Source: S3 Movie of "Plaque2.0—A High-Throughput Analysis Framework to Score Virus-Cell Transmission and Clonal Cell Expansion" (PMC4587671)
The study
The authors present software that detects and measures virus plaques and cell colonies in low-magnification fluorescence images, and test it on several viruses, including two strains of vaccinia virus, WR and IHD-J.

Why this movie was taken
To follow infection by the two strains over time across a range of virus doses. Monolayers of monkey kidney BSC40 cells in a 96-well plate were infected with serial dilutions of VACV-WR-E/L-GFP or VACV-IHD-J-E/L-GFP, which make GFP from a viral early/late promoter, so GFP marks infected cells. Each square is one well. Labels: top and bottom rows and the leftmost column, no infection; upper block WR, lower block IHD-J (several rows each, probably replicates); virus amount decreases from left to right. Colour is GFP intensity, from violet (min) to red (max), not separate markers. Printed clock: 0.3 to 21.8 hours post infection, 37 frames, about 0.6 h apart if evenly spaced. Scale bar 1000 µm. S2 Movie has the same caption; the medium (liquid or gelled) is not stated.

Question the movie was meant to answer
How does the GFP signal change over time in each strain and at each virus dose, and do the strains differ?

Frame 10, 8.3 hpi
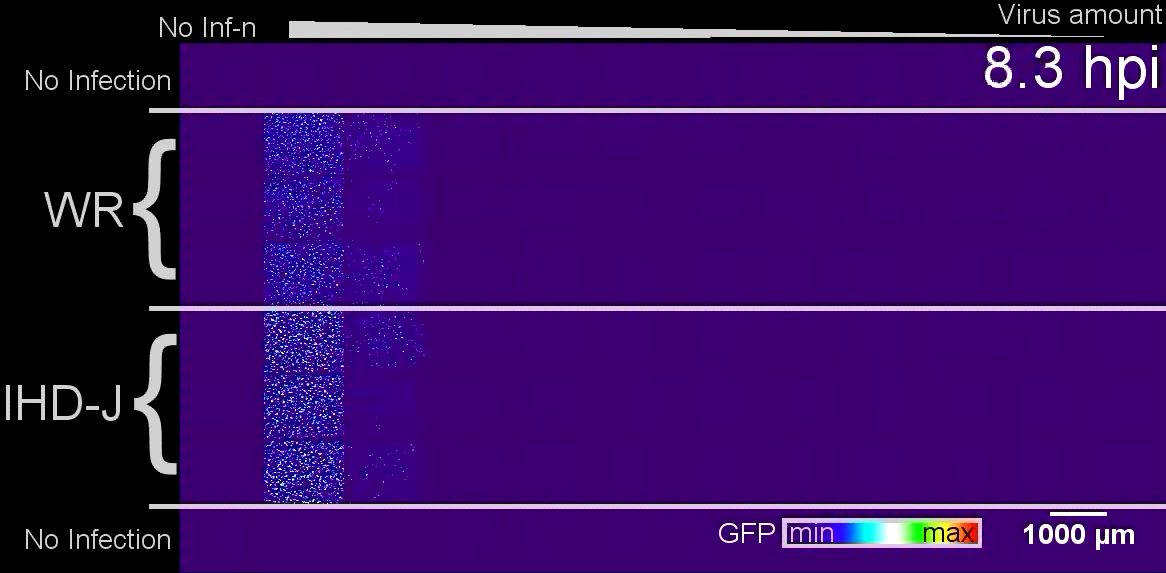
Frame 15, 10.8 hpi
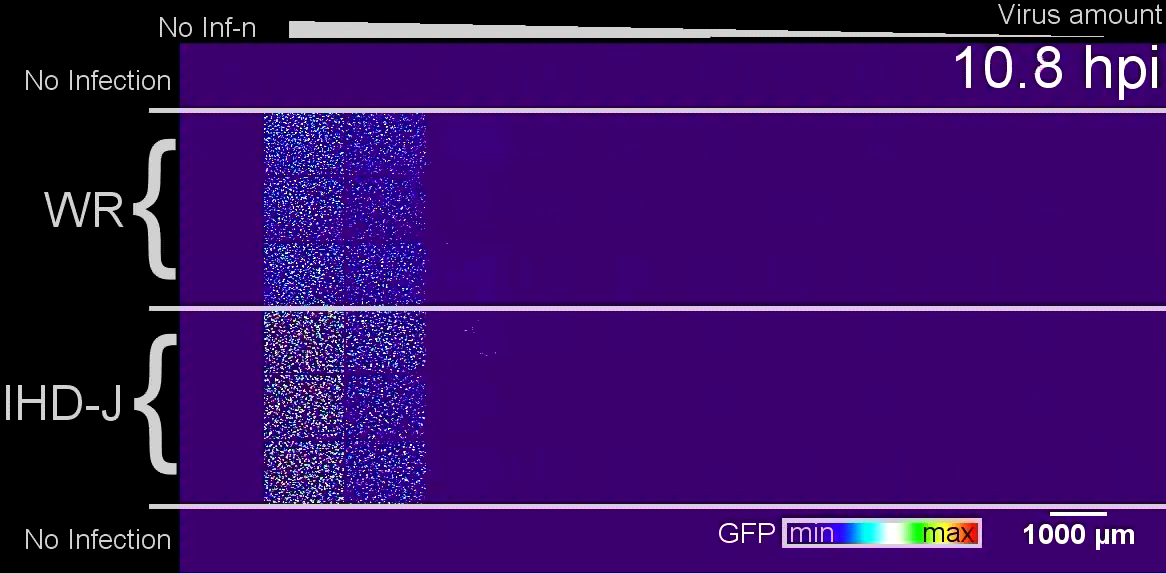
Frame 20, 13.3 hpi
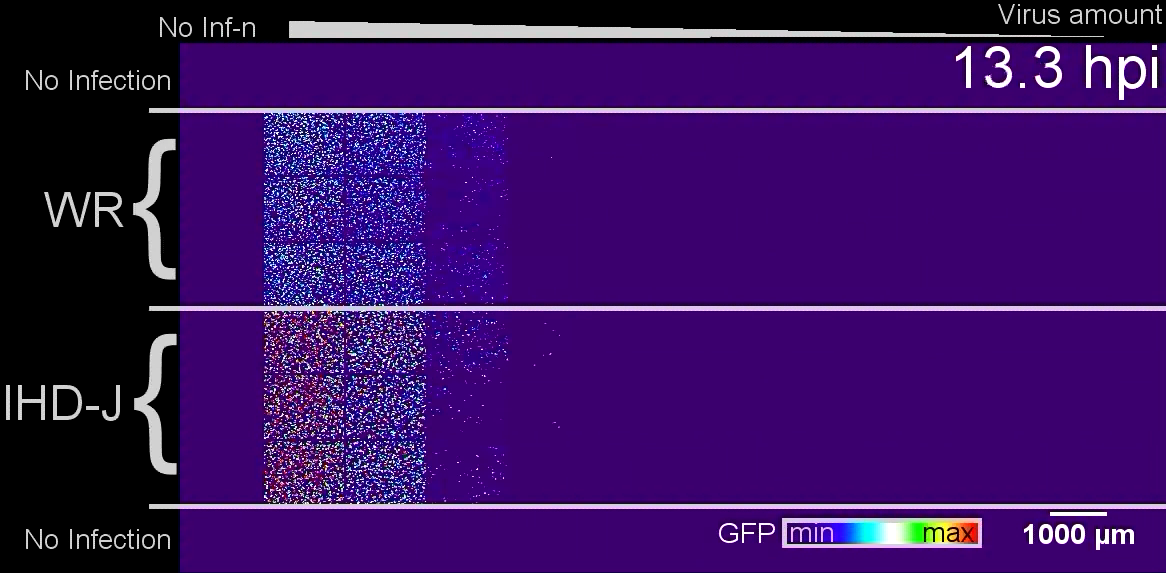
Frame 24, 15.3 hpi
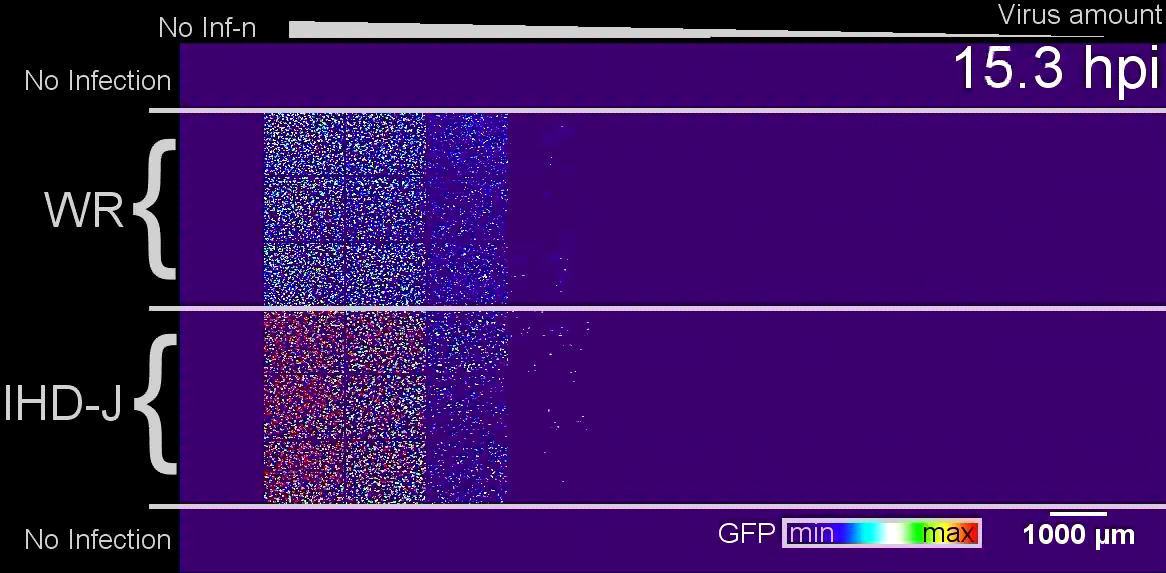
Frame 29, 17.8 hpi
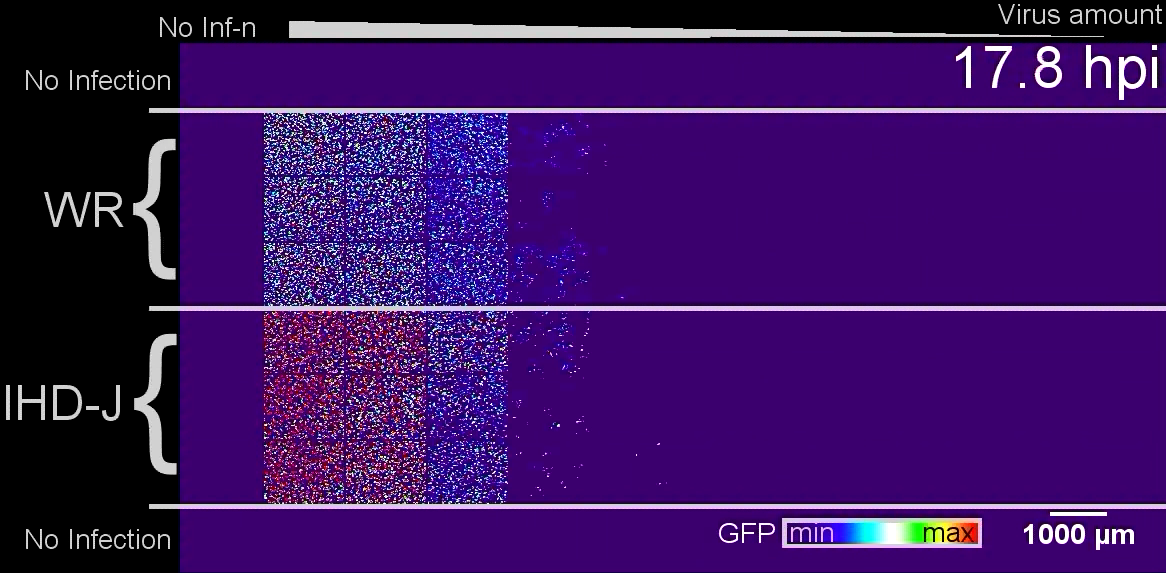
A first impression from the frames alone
IHD-J wells that start later or sparser than WR still end up brighter. At 8.3 to 9.3 hpi the middle IHD-J replicate at the second dose has fewer and dimmer positive cells than the top or bottom WR replicates. By about 14 to 16 hpi it holds brighter cells than they do, including cells in the upper part of the scale. At the third dose, the same IHD-J row trails WR in positive-cell density but its cells become brighter. The crossing is seen in the frames. The inference is that higher input alone cannot explain IHD-J's GFP output, because a higher input should also give earlier and denser onset. Faster late-phase amplification per infected cell, or a stronger or more stable reporter in that virus, fits better. The notes favour stronger output per cell but do not use this within-plate crossover as the test.

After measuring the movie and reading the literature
One vaccinia strain glows brighter despite less virus
In this one plate, wells infected with the IHD-J strain of vaccinia became brighter than WR wells, including WR wells given far more virus or lit up earlier, so the amount of virus added cannot be the whole reason, but the movie cannot say whether the virus, its green reporter or cell shape is responsible.

What could not be tested comes first: no raw images, no single-cell traces, no genome or mRNA counts and no reporter sequences. The cause is open, and all well counts come from one plate.

The observation holds for the wells named. At the second dose the middle IHD-J well trails the top and bottom WR wells at 8.3 and 9.3 h, passes them by 10.8 h and later fills with top-of-scale cells while WR has very few. At the third dose it trails in lit area to 16.3 h and ends far redder.

The lag is not a property of the strain. IHD-J trails in only 4 of 9 well pairs at each of these doses, and row-matched it reaches the cyan level earlier in 7 of 9 pairs; only dim blue signal starts later throughout. The middle row is slow for WR as well.

The brightness difference is general here: 81 of 81 IHD-J/WR well pairs across three doses at 21.8 h, and all nine IHD-J wells above all nine WR wells when compared 7.5 h after their own onset. Dose cannot explain it: all three third-dose IHD-J wells, at about 8 PFU per cell, end redder than all three first-dose WR wells at about 400, despite starting 5-7 h later. Backgrounds are equal.

Some measurements go the other way. Onset-aligned growth of lit area is faster for IHD-J at doses 1 and 2 but equal at dose 3. The published normalized GFP plot, S4C, makes the strains look alike. In S2, IHD-J has the higher red share in 46 of 46 frames in gel and 41 of 46 in liquid, but from one plaque each; in gel the gap nearly closes by 50 h and WR has the larger absolute red area in the last 16 frames. IHD-J cells cover less area there, so rounding may contribute.

More GFP per infected cell is the likeliest inference. A different reporter construct, higher viral expression and cell shape remain unseparated. 'Late-phase amplification' is not shown: first-dose wells differ by 8.3 h.

The paper displays the ingredients in S4A,B,D without stating the overtaking in the passages read. Single-cell work (PMC11347022) already shows that dose moves onset but not late output. What remains is a modest strain example, and a caution against reading reporter brightness as dose or replication speed.

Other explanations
1. Higher IHD-J input. For: axes put IHD-J about twice higher per column, and Methods give 80:1 against 50:1 particles per PFU. Against: IHD-J dose 2 (about 6,400 particles/cell) is below WR dose 1 (about 20,000) yet rises faster, 3 of 3 v 3 of 3. As sole cause about 5%.

2. Rounding or contraction concentrating GFP. For: S2 inset coverage at 50 h 0.50 v 0.84 (gel), 0.61 v 0.82 (liquid), with rounder IHD-J cells. Against: S3 coverage is not smaller, and S4B cells are not visibly smaller at 8.8-10.3 h. Threshold area grows with brightness, so unresolved. About 20% as main cause.

3. Display, lamp, position or palette. Row position does explain most of the middle-row lag. It does not explain brightness: equal backgrounds, three rows per strain, and the same contrast in other plates (S2; Figs 1, 3). Strains occupy fixed blocks, so position is not fully randomized. About 3%.

4. WR signal limited by cell death or bleaching. For: WR dose-1 top-row lit area falls from about 0.30 to 0.26 after 18 h (plot) and coverage from 0.34 to 0.32. Against: WR red still rises, and the strains differ long before. No viability channel. About 5%.

5. Secondary spread. Could add cells late at dose 3 and spoil matching there; not at doses 1-2 where most cells are infected at 12.3 h. About 3%.

6. Reporter stability or locus: part of the best explanation, untested.

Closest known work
Nearest opened: PMC11347022 (passages), single-cell vaccinia in HeLa with E/L and late reporters. MOI shifts start times but not late-reporter slope or maximum; start time does not predict yield; early slope does rise with MOI. Same: when expression starts is separate from how high it goes. Differs: no WR v IHD-J comparison in the passages read, other cells and reporters.
PMC4587671 (source, opened): see above.
Not opened, abstracts only: PMC8612144, PMC8393244, PMC8140350, PMC11656774; none describes IHD-J v WR GFP matched for onset.
Left as new: only that a between-strain GFP difference persists across dose and at equal time since onset in this plate. Seven searches of one open collection.

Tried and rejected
Nearest-colour decoding to absolute intensity: palette non-monotonic, colours mixed by compression (median residual about 50). Single-cell tracking: not attempted, cells are about 2-3 pixels. S2 inset onset times: rejected, text and frame pixels gave false 2.5 h readings in three of four insets; replaced by tighter crops. The idea that IHD-J as a strain starts later in bright cells: came out against (7 of 9 row-matched pairs earlier). A uniformly steeper onset-aligned rise: fails at dose 3.

